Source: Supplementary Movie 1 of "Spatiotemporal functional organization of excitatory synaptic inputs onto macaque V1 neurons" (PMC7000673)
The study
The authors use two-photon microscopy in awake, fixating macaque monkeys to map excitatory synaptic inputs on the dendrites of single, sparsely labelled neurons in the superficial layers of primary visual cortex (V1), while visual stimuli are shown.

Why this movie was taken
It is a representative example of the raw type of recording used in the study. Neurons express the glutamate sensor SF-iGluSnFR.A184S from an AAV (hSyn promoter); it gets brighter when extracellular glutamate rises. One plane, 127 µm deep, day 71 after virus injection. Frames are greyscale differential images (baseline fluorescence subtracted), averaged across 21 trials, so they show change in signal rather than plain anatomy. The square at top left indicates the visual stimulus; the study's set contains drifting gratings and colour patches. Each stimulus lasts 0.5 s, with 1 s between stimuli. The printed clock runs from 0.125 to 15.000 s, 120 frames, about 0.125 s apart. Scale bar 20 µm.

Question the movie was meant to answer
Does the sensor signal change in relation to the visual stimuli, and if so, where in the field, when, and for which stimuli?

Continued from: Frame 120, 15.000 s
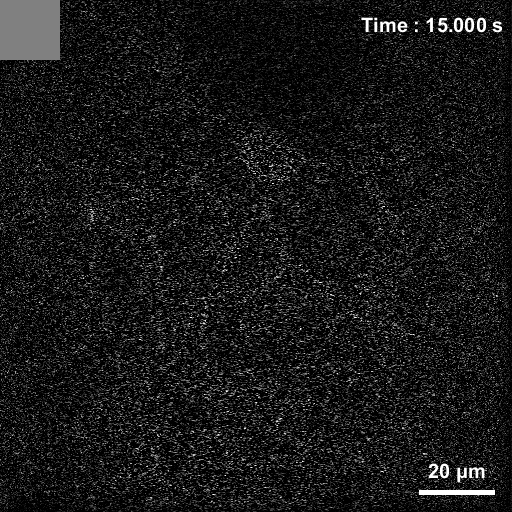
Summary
V1 dendrites receive glutamate from many presynaptic axons, and SF-iGluSnFR.A184S reports its arrival at the neuron's membrane rather than the neuron's own spikes. Each of ten stimuli, 1.5 s apart, brings a volley of input. The six gratings, from horizontal at 0.625 s through 30° steps (2.125, 3.625, 5.125, 6.625 and 8.125 s), drive overlapping but shifting sets: separate sites for horizontal, the left descending dendrite most for steep and vertical gratings, and nearly continuous signal over about 45 µm for the last. Red, yellow, cyan and magenta patches, from 9.625, 11.125, 12.625 and 14.125 s, drive scattered, more compact sites, with red and magenta most alike. Signal usually falls within about 0.5 s of offset, probably through ended release and slow sensor unbinding. The soma rises far less than the hotspots, but clearly under several oblique gratings and yellow. The four frames before each stimulus serve as its baseline, so their quietness is partly built in.

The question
Yes, the sensor signal changes with the stimuli. Glutamate rises at compact sites on the descending dendrites, left process and right-hand branch, usually within one frame of stimulus appearance, sometimes with a faint trace one frame earlier, and mostly declines in the blank. Frames at 0.875, 2.250, 3.875, 5.375, 6.875, 8.375, 9.625, 11.250, 12.625 and 14.125 s show different patterns. When and where are clear. For which stimuli is answered within this averaged run: each pattern is steadier across its own frames than it is similar to other stimuli's, but one average of 21 trials gives no trial variability, significance test or full tuning. Many sites keep their position within about 0.5 µm across stimuli, so sideways movement cannot explain the differences; a change of focus remains possible for the even outlines.

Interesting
First, neighbouring inputs differ in colour preference. Below and right of the soma, one site responds to red, yellow and magenta but hardly to cyan, while another 5 µm away responds to yellow and cyan. Two left-process sites 3.4 µm apart, and two lower-left sites 7 µm apart, also separate red from cyan. Confidence is high that the sites differ, moderate that cone signals are the cause, since luminance was not visibly controlled. In mice, a related A184S sensor's signals stay correlated over 3.6 µm (PMC10250197), so each site may pool many synapses, some on other cells. Isoluminant patches and a sharper, postsynaptic sensor would test this.

Second, the lower-right site driven by red and magenta is dark late in the cyan patch and brightens after it ends (13.125-13.500 s), probably a cone-opponent off response; a segment driven by cyan likewise peaks after red ends (10.125 s). Confidence is moderate; longer blanks and single trials would help.

Third, after offset the soma with the left dendrite and the lower-right process seesaw: stimuli that leave one bright leave the other dim. A small stimulus-locked focus change, or diffuse glutamate with different tuning, could cause this. Confidence in the pattern is moderate and in its cause low. A glutamate-insensitive membrane marker should show the same outlines if focus is responsible.

